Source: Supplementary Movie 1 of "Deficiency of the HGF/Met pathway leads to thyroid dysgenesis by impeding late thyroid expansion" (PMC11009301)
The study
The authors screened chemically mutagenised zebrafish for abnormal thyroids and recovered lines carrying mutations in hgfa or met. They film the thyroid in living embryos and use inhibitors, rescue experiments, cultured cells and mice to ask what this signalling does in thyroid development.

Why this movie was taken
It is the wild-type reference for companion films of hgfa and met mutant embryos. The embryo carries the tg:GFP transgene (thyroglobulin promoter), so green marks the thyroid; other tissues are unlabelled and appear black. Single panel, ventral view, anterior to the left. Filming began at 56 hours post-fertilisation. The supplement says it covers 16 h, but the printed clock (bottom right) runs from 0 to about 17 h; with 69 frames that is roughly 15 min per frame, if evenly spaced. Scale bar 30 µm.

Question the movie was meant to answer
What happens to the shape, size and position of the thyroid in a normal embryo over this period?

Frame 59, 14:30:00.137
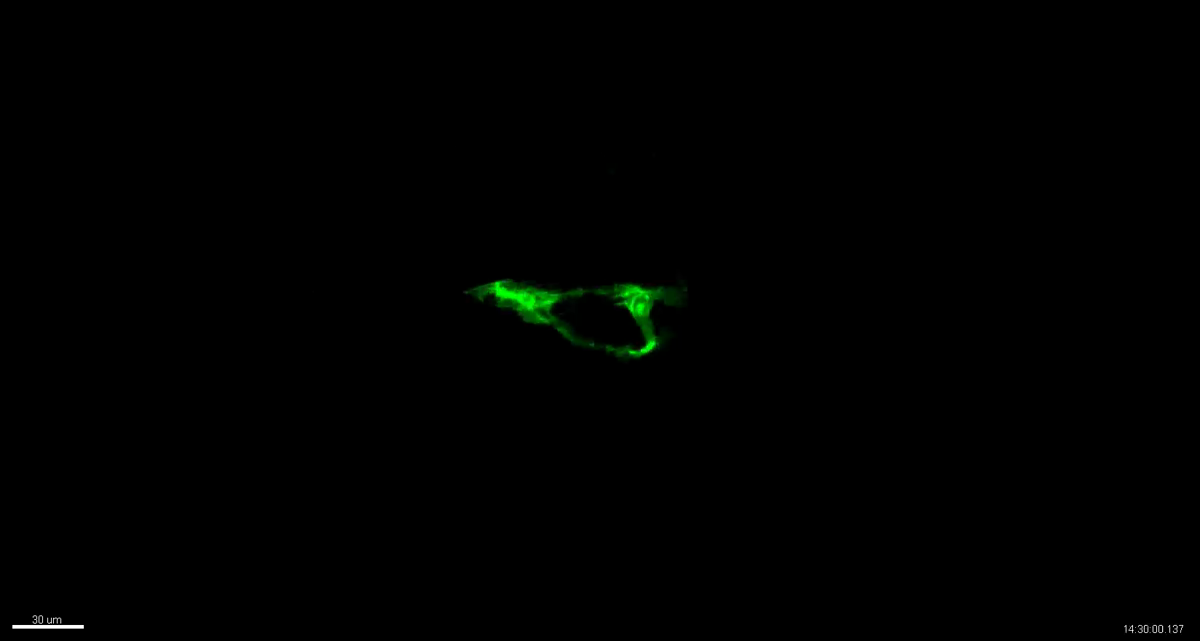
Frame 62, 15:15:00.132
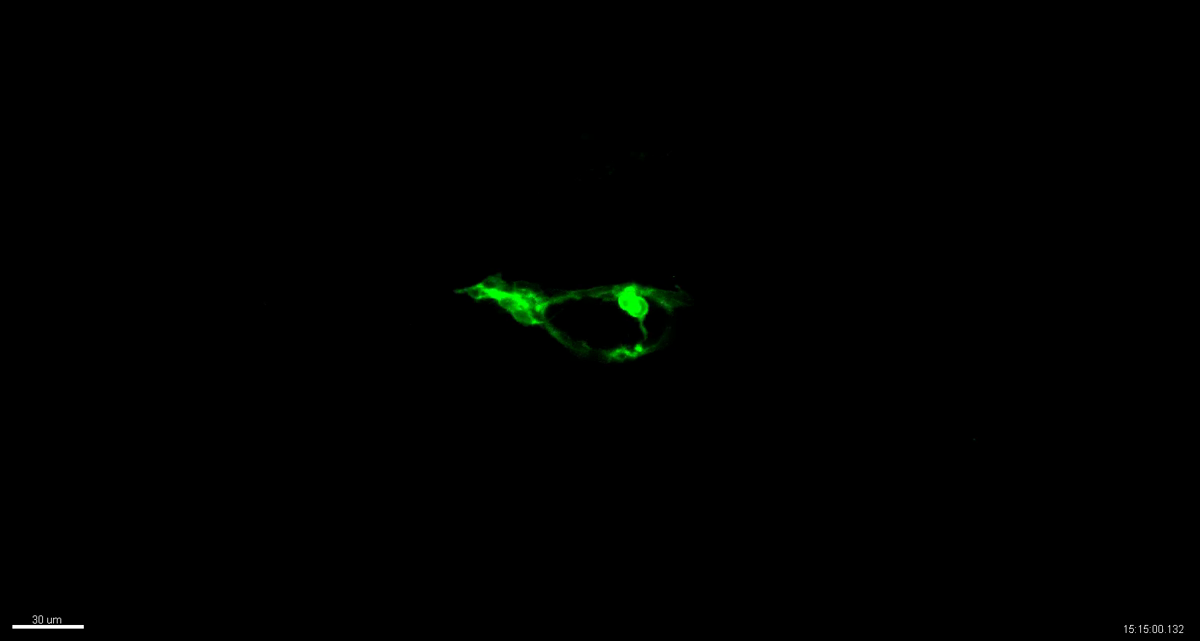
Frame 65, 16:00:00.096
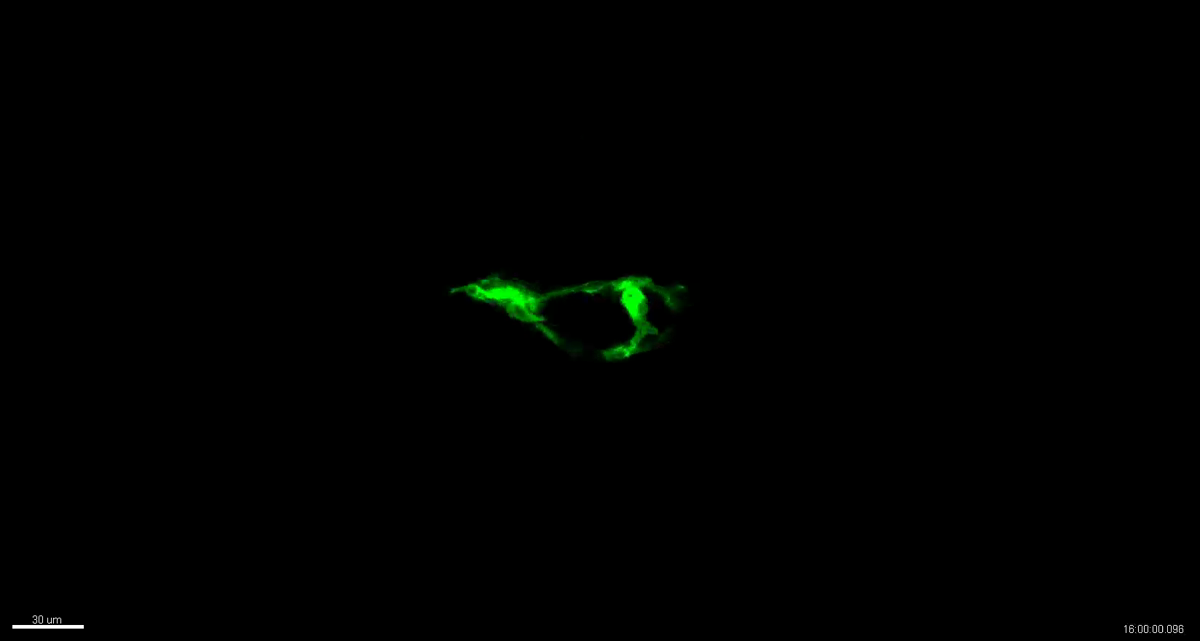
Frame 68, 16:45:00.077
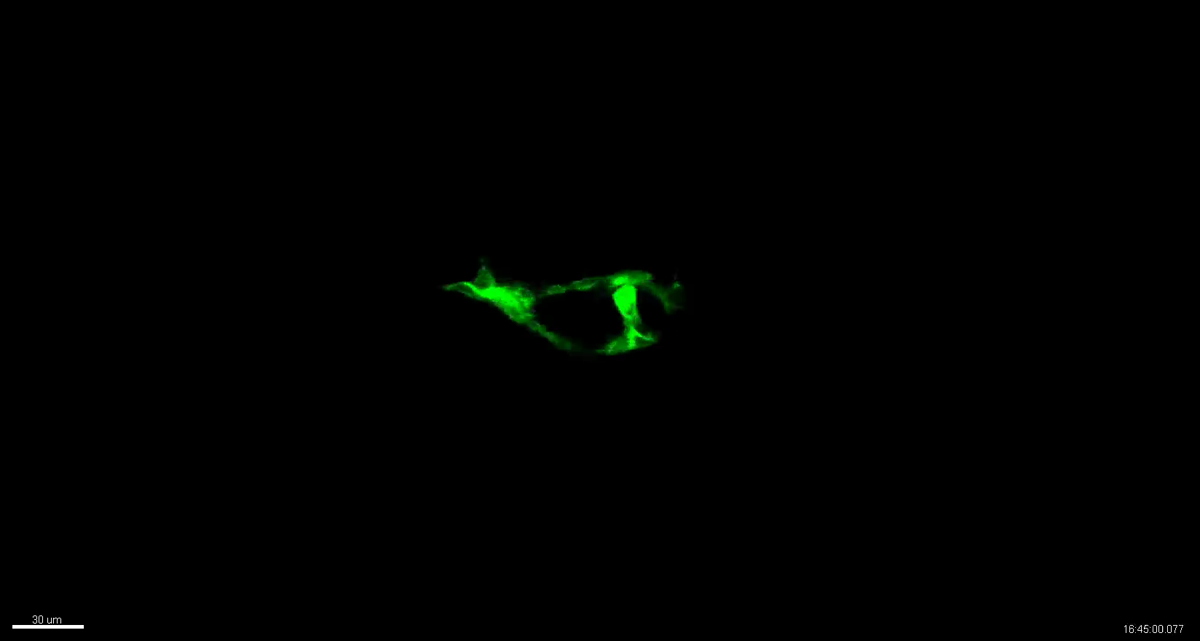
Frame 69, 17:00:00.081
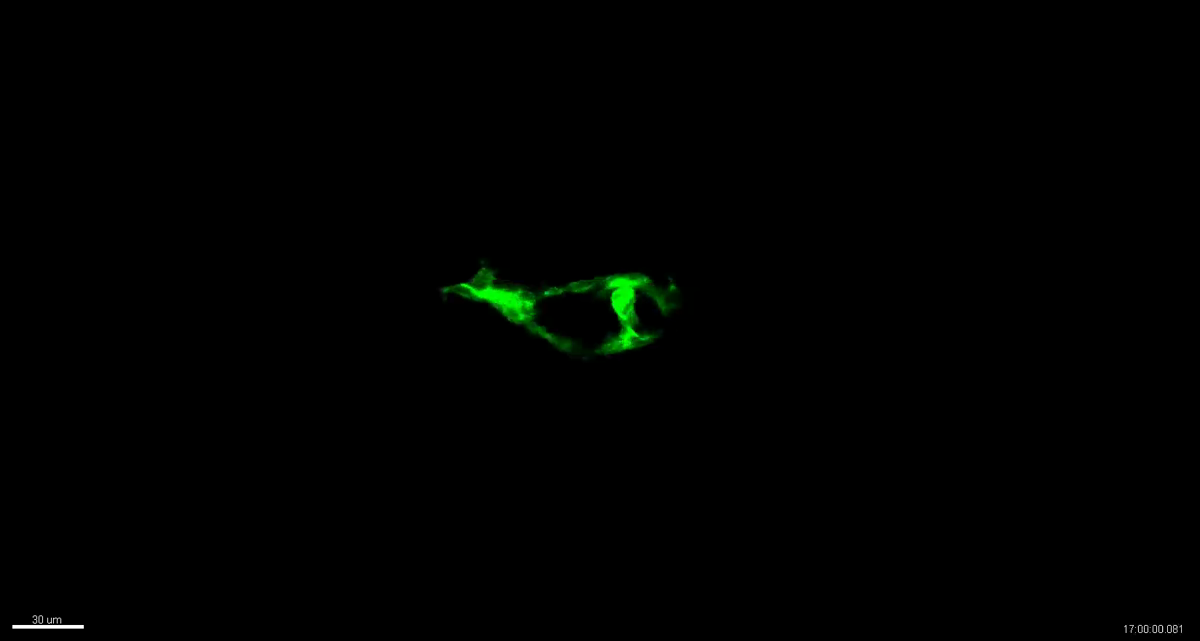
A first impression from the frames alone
A reporter-positive cell probably divides inside a one-cell-wide bridge, and its daughters respread along the thread it left. The frames show a wedge-shaped bridging cell become a bright sphere about 11 µm across (frame 61). It keeps one thin thread to the bend, becomes two-lobed (frame 62), then lengthens again while the thread thickens into a band (frames 63-65). The lobes lie roughly along the bridge, so division along that axis could lengthen or restore the link. Retention fibres guiding daughters back are known from other cell types. Mitosis and guided respreading are inferred here. This would show a cell with an active thyroglobulin reporter dividing at a point where gland continuity depends on it.

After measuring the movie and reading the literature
Thyroid link cell rounds up, possibly divides
In one normal zebrafish embryo, one glowing thyroid cell in a thin link between two arms of the gland balls up, becomes elongated 15 minutes later and spreads out again, which looks most like cell division although no nuclei or dividing furrow could be confirmed.

What cannot be tested comes first. The film has no nuclear or membrane marker, so division cannot be proved, and the one shape test for a cleavage furrow did not support it: with the neighbouring cell's cap cropped away, the frame-62 body is convex, solidity 0.95. Everything below rests on 1 event in 1 embryo.

Late in this wild-type film a thin cross-link joins the two posterior arms of the thyroid. A cell body sits at its top and a flat strip runs down to the other arm. A bright upper-arm neighbour moves in beside it in frames 54-60.

At frame 61 (15:00 h) the body becomes a sphere of about 11 µm while the strip shrinks from 6-7 µm to about 1.5 µm. The largest circle inside the bright signal doubles, 4.9 to 10.2 µm, a jump not seen earlier in that region. At frame 62 the body is elongated at every threshold, aspect ratio 1.49-1.65, with two separate dim spots inside. From frame 63 a bright wedge lies beside a dimmer band that reaches the lower arm. Frame 61 is a video keyframe, but the keyframe at 49 produced no similar change, so the rounding is real and only its onset is blurred.

Several measurements weaken the first reading. Two fitted discs lie scarcely farther apart in frame 62 than when forced on the sphere. Equal projected area depends on the crop. The fitted axis is 16-36 degrees from horizontal, not along the near-vertical link. The thread is faint near the arm in frame 62 (18/255), although similar values occur in frames 44-48 when the link looked whole. The rebuilt band's foot lands beside the old tip, which stays as a spur.

Mitosis remains the best explanation, about 67%; rounding without division, with the neighbour as second object, about 23%. Guided return along a retention fibre is untested, about 20%, and the importance of the event for gland continuity was not examined.

The other three films cannot test it: 0 of 3, cells unresolved or too sparse.

Fig. 4A shows this film only to 12 h, and the text passages do not mention the event. Supplementary Fig. 4 shows about a third of thyrocytes EdU-labelled at 4 dpf, and a review reports doubling from 55 hpf, so division here is expected. The nearest paper opened describes rounding and division of endothelial cells within zebrafish sprouts. What is left as new is a possible thyroid example at a thin link: a modest lead.

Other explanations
1) Rounding and re-adhesion without division, with the apparent second lobe or second object supplied by the upper-arm neighbour: about 23%. For: neighbour present at the top of the link from frames 54-60, cap box brightening over frames 61-63, convex body in frame 62 when the cap is excluded, no nuclei marked. Against: two internal dim spots in frame 62 against one L-shaped spot in frame 61, and the side-by-side objects afterwards.
2) Focus, rendering or keyframe artefact making the sphere: about 4%. For: frame 61 is a keyframe and the display saturates. Against: the keyframe at 49 gives no such change.
3) Apoptosis: about 3%. Against: no fragments, no GFP loss, bright cell still present in frame 69.
4) A separate round cell lying over the link: about 3%. Against: the strip thins in the very frame the sphere appears and is joined to it.

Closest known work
Nearest: PMC4610218 (opened, passages). Zebrafish endothelial tip cells in sprouts (n=15 vessels) round up, divide and stay joined by a thin bridge while front filopodia continue. Same: a cell dividing within a thin strand of a growing network. Differs: vessel, with proper markers. What is left as new: only the thyroid setting and the site, seen once.
PMC11009301 (source, opened): EdU in reporter-positive thyrocytes at 4 dpf; no live division.
PMC8213386 (review, opened, passages): thyroid proliferation doubles follicular cells at 55-120 hpf; no single-cell event.
PMC7614879 (opened, passages): cultured cells keep retraction fibres in mitosis and daughters respread along them; Ras-ERK activity severs them. Same proposed mechanism; differs in culture and evidence.
PMC7619237 (opened, passages): elongated endothelial cells may keep protrusions in mitosis and give unequal daughters; here rounding is nearly full.
PMC10700497 (opened, passages): thyrocytes protrude and form new follicles in zebrafish; no division in the passages returned.
PMC8091578, PMC5884836, PMC5825846, PMC8719337: search results only, not opened.

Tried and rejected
Isolated-blob search: missed the frame-61 sphere, so it cannot count as negative. Opening-based scan gave no output; replaced by an inscribed-circle trace that does find the sphere. Two-disc fit as proof of two daughters: rejected after the threshold and crop checks, since it favours any elongated body. Constant projected area: rejected as crop-dependent. Weakest-point brightness as proof of a broken link: rejected, because equally low values occur in frames 44-48. GFP conservation: not usable with saturation. Mutants as controls: cells unresolved.

